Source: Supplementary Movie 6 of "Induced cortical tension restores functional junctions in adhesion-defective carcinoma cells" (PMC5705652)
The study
The authors work with cultured human colon carcinoma HT29 cells, which associate loosely and lack normal apical junctions. They treat them with nocodazole, a drug that depolymerises microtubules, and examine actin, myosin and junction proteins.

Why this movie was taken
It is a laser ablation experiment on thin filamentous actin structures at the cell borders, which the authors call 'protrusions', to test their mechanical state. The cells express Lifeact-EGFP, which labels F-actin (shown in white on black), and were treated with 10 µM nocodazole for 1 h before imaging. No gene was knocked down. A 349-nm UV laser was applied to one protrusion at the point marked by the yellow arrowhead. Single panel, laser-scanning confocal, 60x oil lens; one frame per second for 10 s (10 frames). There is no clock or scale bar in the frames shown. The text does not say which frame is the moment of the laser pulse, nor which side of the image is cell cortex and which is junction.

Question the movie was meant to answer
What happens to an actin protrusion, on each side of the targeted point, when a laser is applied to it?

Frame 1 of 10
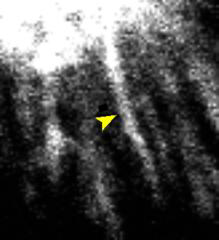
Thin bundles of F-actin, the protrusions, span the border region of these HT29 cells, running roughly parallel from a dense actin mass into an actin-poor zone. Lifeact-EGFP reports filamentous actin only, so neither the plasma membrane nor myosin is visible. In another movie of this study, nocodazole-treated HT29 cells extend similar protrusions from their F-actin-rich body toward neighbouring cells. The saturated mass is therefore probably the cortex side and the thin outer ends the junction side, though this frame alone cannot prove it.

In other cells, nocodazole frees GEF-H1 from microtubules, which activates RhoA and, through ROCK, myosin II (PMC2705188). An hour of drug has therefore probably raised contractility here, though actin alone does not show force. Bundles like these could be cables pulled by myosin, struts pushed out by polymerisation, or slack tethers such as retraction fibres.

Cutting one tells these apart. A cable under tension should recoil from the cut on both sides if both ends are anchored and free to move; a slack one should gap with little movement, and a compressed one should not spring apart. Unequal recoil would point to different anchorage, drag or contractility along its length.

At present the targeted protrusion is unbroken: its F-actin is densest where it joins the mass, thins along its length and continues past the arrowhead without a gap. It is fairly straight, which is compatible with tension but does not prove it. This is most likely the state before the cut.

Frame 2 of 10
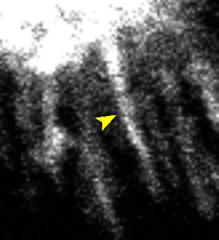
The targeted protrusion still holds together, with no clear cut or recoil. Its F-actin runs unbroken from the dense mass past the targeted point, and both parts keep their positions. The bundle looks a little dimmer and looser just on the mass side of that point, and narrower and crisper beyond it. Neighbouring, untargeted bundles fluctuate by a similar amount, so this is probably scan noise or slight movement in focus rather than severed filaments. Early laser damage that has not yet parted the bundle cannot be excluded.

The neighbouring bundles also stay in place, so the border is nearly static over one second. That gives a useful baseline: myosin-driven shortening or actin turnover would usually alter a bundle like this over many seconds, whereas elastic recoil of a cut, tensed cable should begin within about a second. The protrusion's steadiness fits balanced forces along it, but a slack bundle would look just as still.

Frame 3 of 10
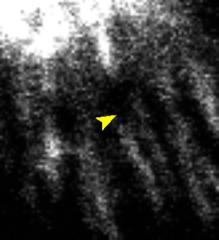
The targeted protrusion has parted and both sides have moved away from the cut, so it was probably carrying tension. Within one second a gap of five to six bundle widths opens, mostly on the mass side of the targeted point. The stump has drawn back, and the edge of the dense mass retreats by about one bundle width, so part of this is the network yielding. The far segment moves outward by more than a bundle width and now lies nearly a width to the side of its former line. Recoil along its own axis would have kept it on that line, so it was probably carried by moving surroundings. Bleaching could darken the gap but would not displace what remains. Actin destroyed or bleached there makes the gap overstate the recoil, so the gap's lopsided position does not yet show which side recoiled more.

The effect is wider than one bundle. Uncut neighbours on one side move outward by almost a bundle width, a thin neighbour on the other side shifts sideways with the far segment, and more distant bundles there move less. One uncut neighbour loses most of its F-actin between the dense mass and its bright patch, and the haze between bundles fades. Release of a connected, loaded network would explain this; collateral laser damage or a jump in focus could contribute.

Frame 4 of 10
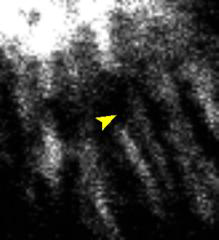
The cut protrusion is still relaxing, and its two sides now behave differently. The stump on the dense-mass side draws back further, by over half a bundle width: its bright F-actin ends closer to the mass, leaving only a faint tip. The far segment barely moves, and its small outward shift is similar to that of uncut neighbours, so some of it may be shared network movement or drift. Its bundle is crisp again, so motion or focus probably blurred it during the break. It remains about a third dimmer than before the cut, while the uncut bundles beside it are only slightly dimmer, so bleaching or filament loss near the pulse probably contributes.

Continued retraction after the break suits viscoelastic recoil, with stored tension released against drag and perhaps myosin still pulling the freed stump inward. The mass beside the stump does not clearly retreat further, so this step looks local. The far segment may be held by firmer anchorage or attachments along its length, though loss of F-actin at the stump's tip could exaggerate the asymmetry. The gap shows no refilling, so actin repair has not visibly begun.

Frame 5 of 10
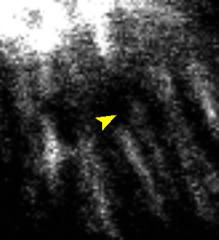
The recoil slows over this second. The stump's bright core ends about where it did a second ago, and only the fainter F-actin at its tip has thinned further, which could be continued slight retraction, filament loss or scan noise. A fast start followed by slowing is expected when stored tension is released and then damped by drag in the surrounding network. One slow second cannot separate passive relaxation from myosin pulling: severed stress fibres in other cells are followed for 80 s and fitted as viscoelastic cables, and their myosin both drives and resists the retraction (PMC4559901).

The far segment stays close to its new position and straight, without collapsing or curling. Firm anchorage, perhaps through attachments along its length, would explain this, and so would less tension stored on that side. The uncut neighbours stay near the places they took at the break, and the neighbour that lost F-actin next to the mass has not regained it. The border therefore holds together but keeps a broader F-actin-poor zone than the severed bundle alone would leave. The gap remains empty of F-actin, with no visible repair.

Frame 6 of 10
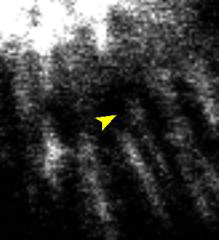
The cut protrusion is not yet at mechanical rest. The stump's bright F-actin core ends nearer the dense mass than a second ago by almost half a bundle width, roughly half the step seen in the first second after the break. This probably reflects viscoelastic recoil continuing slowly, or weak myosin pulling, although the edge of the mass also draws back a little, so the stump and its base may be yielding together.

The far segment remains a straight bundle. Its near end looks fainter and begins farther from the cut, but the near end of an uncut neighbour fades in a similar way, so shared network movement, slight defocus or scan noise could account for it as well as renewed recoil. The uneven response therefore persists: the stump keeps shortening toward the mass while most of the far part stays close to the position it took at the break. That still fits firmer attachment or less stored tension on the far side. F-actin has not bridged the gap, so any repair is slower than these few seconds.

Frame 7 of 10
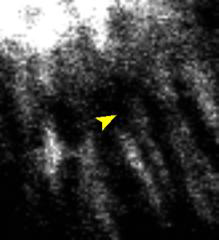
The cut protrusion barely moves over this second, four to five seconds after it parted. The stump's bright F-actin ends almost where it did a second ago, and the far segment's near end also stays put to within scan noise. One still second does not show that the tension is spent, because the stump has been withdrawing in uneven steps and has lost more than half a bundle width over the last three seconds. Slow viscous relaxation, or weak myosin pulling against crosslinks and drag, remains possible. A short stub still projects from the mass, which suggests that the stump's base stays coupled to the dense network.

F-actin in the far segment and a neighbouring uncut bundle looks somewhat more sharply defined, probably from focus or scan noise rather than assembly. Another uncut bundle remains faint between the mass and its bright patch, as it has since the break; this is a lasting loss of F-actin rather than flicker, either from stretching or rupture with the network or from collateral damage. The gap is still unbridged, so the pause does not reflect visible F-actin reconnection.

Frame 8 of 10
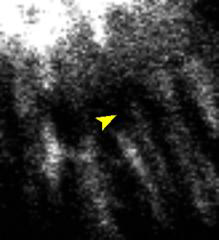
The stump creeps slightly closer to the mass over this second, by about a third of a bundle width, and the edge of the mass draws back with it by a little less. A slow yielding of the dense network, passive or myosin-driven, would produce this; a single step is not far above scan noise, but it continues the earlier withdrawal. The far segment stays straight with its near end in place, so the two sides still respond unequally.

The lasting gap, now five to six seconds old, also helps separate cutting from bleaching. In other cells Lifeact on actin recovers from bleaching with a half-time of about half a second (PMC10976963), so intact but bleached filaments should have started to regain signal by now. No bundle has reappeared between the two ends, which favours real loss of filaments, although a large bleached pool of probe could slow recovery.

The uncut neighbours keep roughly their positions. One has a brighter spot near the mass, and some flicker in brightness, which does not show actin assembly. The stretch that a neighbour lost beside the mass at the break is still empty, which by the same argument favours actin loss or displacement there over bleaching.

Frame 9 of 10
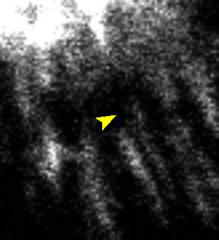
The severed protrusion pauses, with no clear further recoil or repair about six to seven seconds after it parted. The stump's bright F-actin ends where it did a second ago, or very slightly farther out, while the bright part of the far segment lies slightly farther from the cut. An uncut neighbour's bright patches make similar small shifts, so this is probably network jitter or scan noise rather than renewed separation. The stump's withdrawal has come in uneven steps, so one still second does not mark its end.

The far bundle remains straight and its F-actin can be followed along its length, so the cut has not led to visible unravelling or wholesale depolymerisation from the new end. Crosslinkers and lateral attachments probably hold it together, although slow loss of filaments would be hard to see over a few seconds.

The lasting separation supports tension before the cut, but not its source: without a myosin-inhibited or drug-free comparison, this movie cannot assign it to myosin or to nocodazole.

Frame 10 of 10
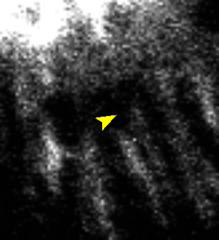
The cut protrusion ends the movie still severed, about seven to eight seconds after it parted, with no F-actin bridging the two sides. The stump's saturated F-actin is shorter and blunter by over a third of a bundle width, and the nearby edge of the dense mass has drawn back too. This step alone could be flicker, but the stump has withdrawn by more than a bundle width since its early fast recoil, so slow viscous creep of the network or sustained weak myosin pulling is the better reading. The far segment stays straight, dimmer than before the cut and close to where the break left it. The uncut neighbours persist, though one still lacks the F-actin that joined it to the mass.

Overall, both sides moved at the break; afterwards the mass side kept retracting, quickly and then slowly, while the far side moved little. Tension before the cut is the best reading, probably with a compliant or contractile network on the mass side and firmer anchorage or drag beyond. One ablation cannot separate these or measure force, and actin alone does not prove which side is cortex and which is junction.

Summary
In these nocodazole-treated HT29 cells, F-actin protrusions link a dense actin mass to an actin-poor zone. In other cells, microtubule loss raises myosin contractility through GEF-H1 and RhoA (PMC2705188), so the bundles are probably loaded; myosin was not imaged here. The targeted protrusion is intact at 0–1 s (frames 1–2) and severed by 2 s (frame 3). In that one second a gap of five to six bundle widths opens, the mass edge retreats by about a width, and the far segment moves outward by more than a width, off its former line. Uncut neighbours also move, and one loses most of its F-actin beside the mass.

The stump then retracts again to 3 s and keeps creeping back in small uneven steps, at about a fifth of a bundle width per second, to the end. The gap lengthens by roughly half between 2 and 9 s, mainly on the mass side. The far segment stays a straight bundle, dimmer than before, and no F-actin bridges the gap. This course fits stored tension released against viscous drag, with slow network yielding or weak myosin pulling afterwards. The cut bundle was probably part of a connected, load-bearing network.

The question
Once cut, the protrusion parts and its two sides move away from each other, toward the mass and outward. Frames 1 to 3 show the break and initial movement, and frames 4 to 10 the continuing withdrawal of the stump and the lasting separation. This supports tension before the cut. It answers only partly for each side. In the first second the mass edge and the neighbours move by amounts comparable to the far segment, and destroyed or bleached actin widens the gap, so the recoil of each cut end cannot be isolated. The asymmetry is clearer after that: the stump loses about two more bundle widths by 9 s, while the far end moves much less. Another movie of the study shows such protrusions extending from the F-actin-rich cell body toward neighbouring cells, so the mass is probably the cortex side. The movie cannot prove this, measure force, or show that nocodazole or myosin caused the tension.

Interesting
1. The break affects more than the targeted bundle: the mass retreats, neighbours shift outward, and an uncut neighbour permanently loses F-actin beside the mass. Load may be shared through the network, but collateral laser damage or a focus jump at the pulse could contribute. Opposite movements argue against simple stage drift. In the vinculin-depleted ablation movie, neighbours hold their places when a bundle is cut, which shows that a pulse need not displace them; one cell per condition cannot show that vinculin matters. Confidence in the movement is good, in shared load moderate. Test it by tracking neighbours after mock pulses beside bundles and after cuts at different distances, with and without vinculin.

2. After the first second the stump keeps retracting while the far segment moves little. The far side may be better anchored or less contractile, or the mass more compliant. The slow creep could be passive or myosin-driven. Confidence in the asymmetry is moderate, in its cause low. Test it with labelled myosin, E-cadherin and membrane, faster imaging, cuts at several positions, and ROCK or myosin inhibition.

3. The far bundle persists without visible unravelling, and the gap stays unrepaired for about seven seconds, far longer than Lifeact needs to recover from bleaching in other cells (PMC10976963). Crosslinkers or membrane attachment may stabilise the bundle. Confidence in persistence is good, in mechanism low. Test it by longer imaging with zyxin and α-actinin, crosslinker depletion, and low-power bleaching controls.

